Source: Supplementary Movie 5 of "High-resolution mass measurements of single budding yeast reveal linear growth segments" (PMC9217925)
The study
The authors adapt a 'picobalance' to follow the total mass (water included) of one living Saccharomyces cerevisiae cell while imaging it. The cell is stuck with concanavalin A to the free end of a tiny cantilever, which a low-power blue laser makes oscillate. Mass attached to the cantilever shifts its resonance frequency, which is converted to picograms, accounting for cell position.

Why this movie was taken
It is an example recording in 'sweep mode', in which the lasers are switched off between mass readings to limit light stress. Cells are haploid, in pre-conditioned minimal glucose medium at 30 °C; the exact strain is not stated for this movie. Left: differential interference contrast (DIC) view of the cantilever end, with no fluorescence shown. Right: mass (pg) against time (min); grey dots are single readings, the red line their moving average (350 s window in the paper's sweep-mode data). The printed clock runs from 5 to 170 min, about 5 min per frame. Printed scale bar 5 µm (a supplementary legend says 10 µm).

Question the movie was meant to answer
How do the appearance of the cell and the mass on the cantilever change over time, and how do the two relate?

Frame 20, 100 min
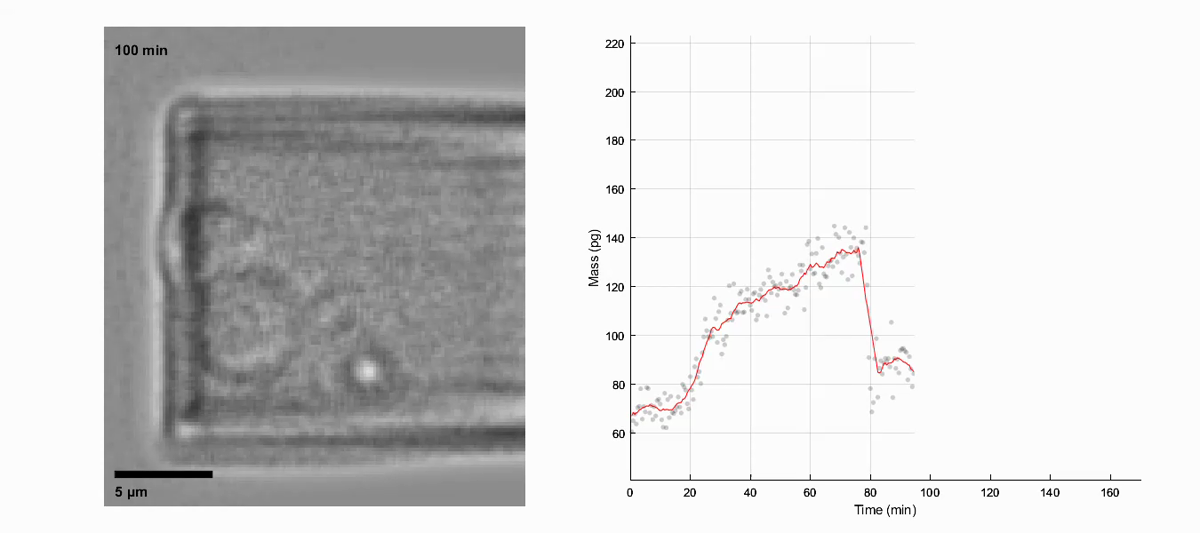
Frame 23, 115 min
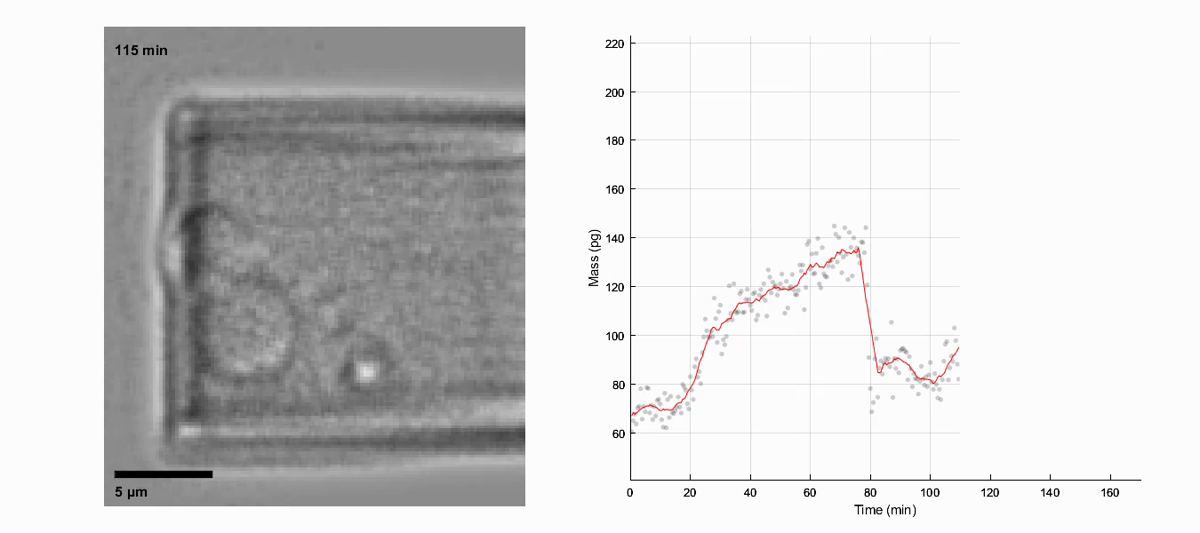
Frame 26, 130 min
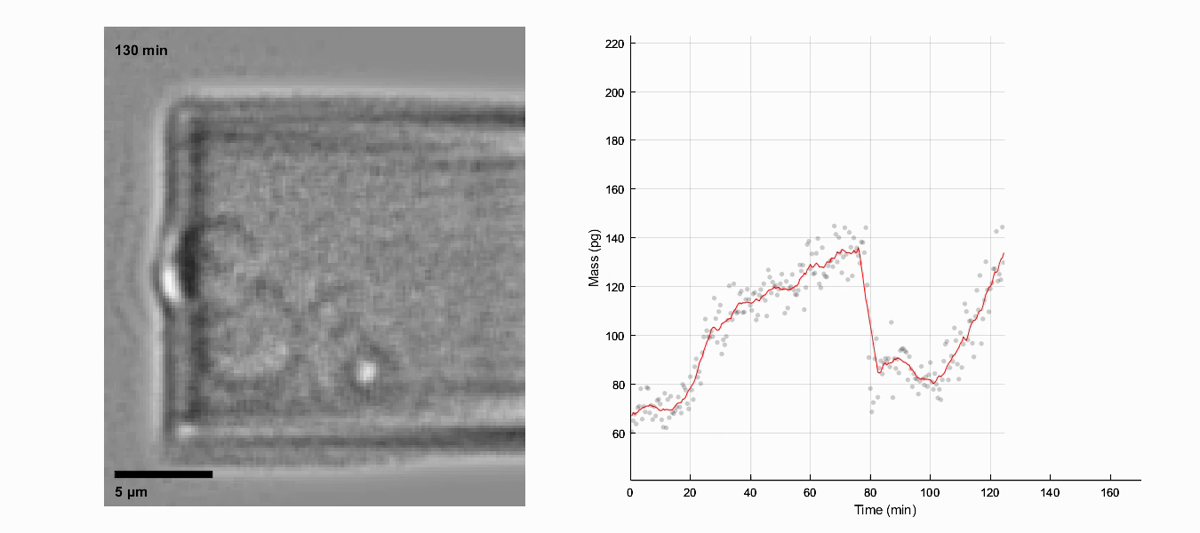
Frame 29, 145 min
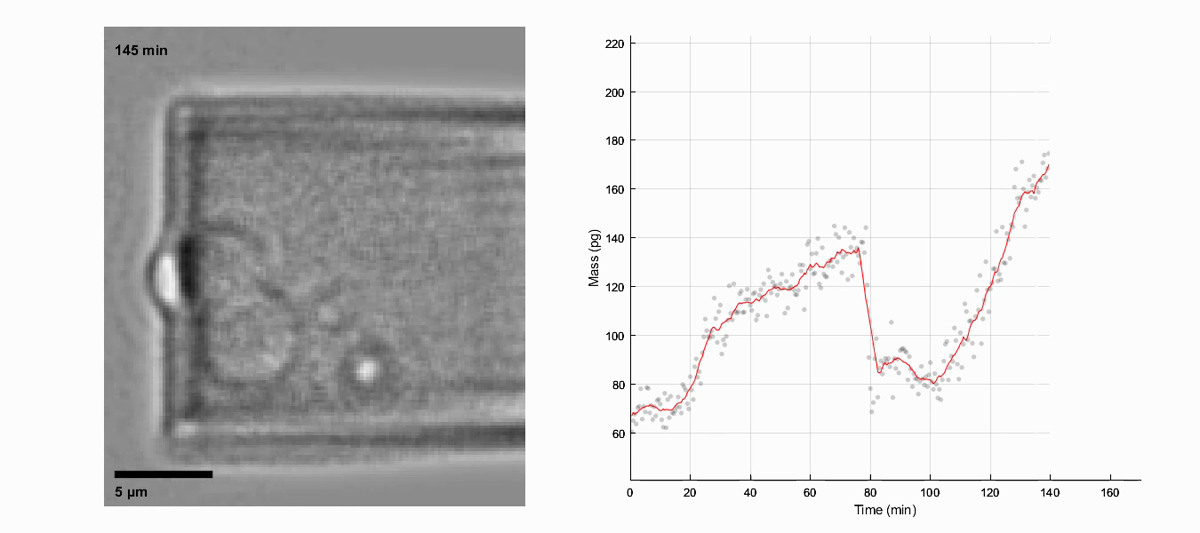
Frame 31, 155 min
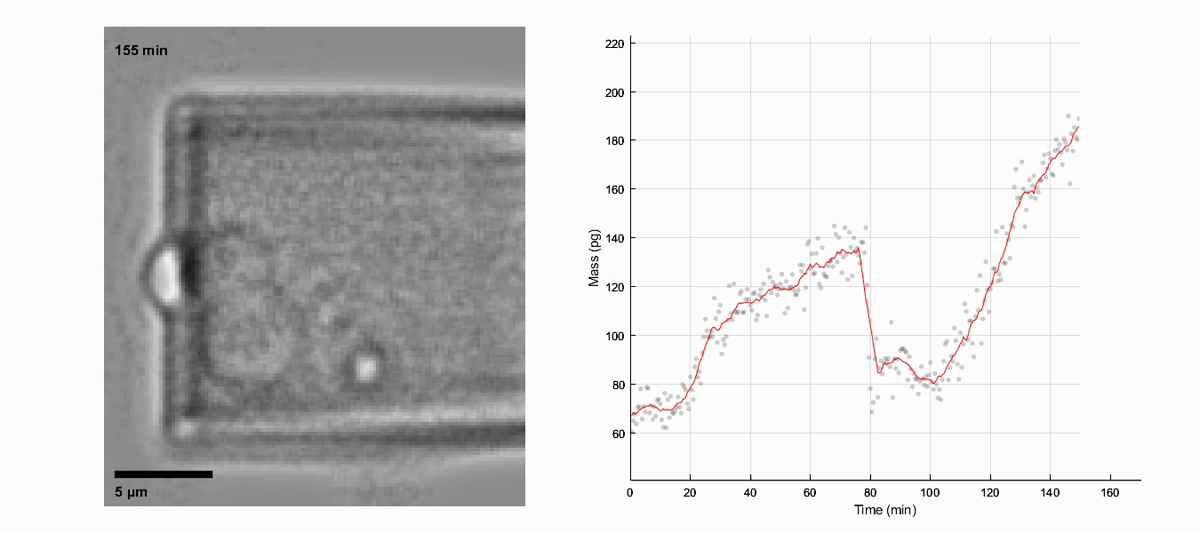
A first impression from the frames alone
Weighed mass returns gradually over about half an hour, after the daughter has already swung back. The daughter is back over the cantilever by clock 100 min, yet the average is still near 80 pg at about 101 min on the graph. It then climbs almost linearly at about 2.6 pg/min. A cell that simply landed and stuck should give a step. A smooth recovery suggests contact that stiffens or spreads slowly, for example by progressive wall-lectin bonding, with growth added. It could instead be a genuine growth burst, though that is fast for biosynthesis alone. The notes infer recoupling but do not explain why it is slow.

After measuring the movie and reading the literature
Daughter yeast cell's weight returns slowly after detaching
In one recording, a newly divided yeast daughter came loose from the tiny scale and about 50 pg vanished from the reading; the weight came back over about 25 to 30 minutes while the two cells visibly shifted and a new bud appeared, so the ramp is probably gradual re-seating of the daughter plus ordinary growth, though contact itself was never measured.

What could not be tested comes first: nothing in the movie measures contact stiffness, damping or phase, there is no non-growing control, and the event occurs once (0 of 5 other movies repeats it). The mechanism is inference.

When a budding yeast divides on the picobalance, the daughter is held by its contact with the mother and any lectin bonds it makes. Here it came loose. Mass falls from about 134 to 85 pg within a couple of minutes near graph time 79 min, as the daughter swings past the cantilever edge. The printed clock leads the graph by 5 min, so its return at clock 100 is graph 95.

The slow return is real. Dots stay near 85 pg until about 107 min (95% interval 104-111), climb at about 3 pg/min, then bend at about 130 min to 1.6 pg/min. One step plus slope fits worse, and the 5.8 min window is too short to make the ramp. The rise accelerates rather than being strictly linear.

The cells are not at rest meanwhile. From clock 110 to 135 the daughter's rim moves about 1.3 µm towards the mother and the mother's rim about 0.4 µm the same way, while the bright particle stays put in clean frames. Movement slows near the bend but continues. A second bulge, lower on the edge, appears at clock 125-130 and reaches about 4.3 µm; the authors mark it as the second daughter.

The gain is about 74 pg; the visible bulge suggests 12-22 pg, a lower bound because part is hidden. The remaining 52-62 pg is close to the 49 pg lost, plus growth, and the later 209 pg is too much for mother plus new bud. I infer that the old daughter was weighed again, gradually. Re-seating of the shifting pair is the simplest pacemaker; bond strengthening at a resting contact is unsupported.

Against this: a 3.8 pg/min rise at 18-27 min had no re-landing, fast segments are printed elsewhere, and rim position tracks mass in cycle 1 too. One abrupt hop with an abrupt rise in Movie 2 fits mass following movement, but is a single case.

The paper plots the curve and explains it as loss of the daughter followed by budding, citing full detachment. The movie shows the outline still there. Apparent mass lost at partial detachment is known in mammalian cells, and weak tethering distorts quartz-balance mass. This is a small new case and a caution for G1 mass curves.

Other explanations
1. True growth burst: about 8%. For: fast early segments without re-landing (3.8±0.7 pg/min, 18-27 min; printed sweep segments 3.39 and 7.79 pg/min, a check, though shorter). Against: 74 pg in 30 min nearly doubles the reading and exceeds the visible new volume. The early fast segment may itself be a coupling effect; unknown.
2. New bud alone, daughter lost (the authors' reading): about 7%. For: a second bulge does appear, and its hidden part makes its volume uncertain. Against: the old outline is still there beside it at clock 125-130, mass rises before the bulge is clear, and the final mass is too high.
3. Intermittent contact averaged into a ramp, or several small steps: about 10%, a variant of recoupling that may overlap the main claim. Dot SD 9.1 in the ramp vs 6.0 before and after, but 7.1 in cycle 1; inconclusive.
4. Position sensitivity: minor. Beam physics (established knowledge) gives roughly 10-20% over a few µm at the tip; it cannot turn 80 into 155 pg.
5. Smoothing or graphics artefact: rejected by the raw dots.
6. Foreign cell landing: none seen at 5 min sampling; about 2%.
One object, not two: that the second bulge is the old daughter rotated outwards is not fully excluded; both outlines in frames 25-26 speak against it.

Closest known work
Nearest opened: PMC7393350 (keyword passages): adherent mammalian cells on resonant pedestals. Apparent mass drops sharply at division as contact area falls (less inertial coupling), and baseline viscoelastic values are restored afterwards; the authors say the dip is not true mass. Same: apparent mass lost through partial detachment, later regained. What is left as new: one example in a walled yeast daughter on lectin, with the pair seen shifting and a graded 25-30 min return.
PMC10031553 (keyword passages): weakly tethered bacteria on a quartz microbalance deviate from mass loading (coupled resonator). Same principle; populations, not one cell.
PMC9217925 (source, opened): plots the trace, reads it as loss plus new budding.
PMC5697875 (abstract only): yeast position on a cantilever alters computed mass.
PMC7782832 (abstract only): prolonged contact strengthens yeast mating adhesion; a different bond.
No paper on slow return of a yeast daughter's apparent mass was found in seven searches of open papers; the search is limited.

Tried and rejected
Smoothing as the cause (raw dots, step vs ramp). Stage drift as the cause of movement (registered frames; particle fixed in clean frames). First edge-protrusion trace was noisy and discarded; replaced by difference-image bulge area, which detects both the known swing-out and the second bulge. The 0-17 min slope in a check is contaminated by tick marks and not used. Bottom-edge and particle readings in several frames of a check are noisy and not used. Intermittent contact: inconclusive. Rim-mass correlation as proof of cause: dropped, because the same correlation strength arises in cycle 1. Movement 'ending' at the break: withdrawn; it slows but continues.

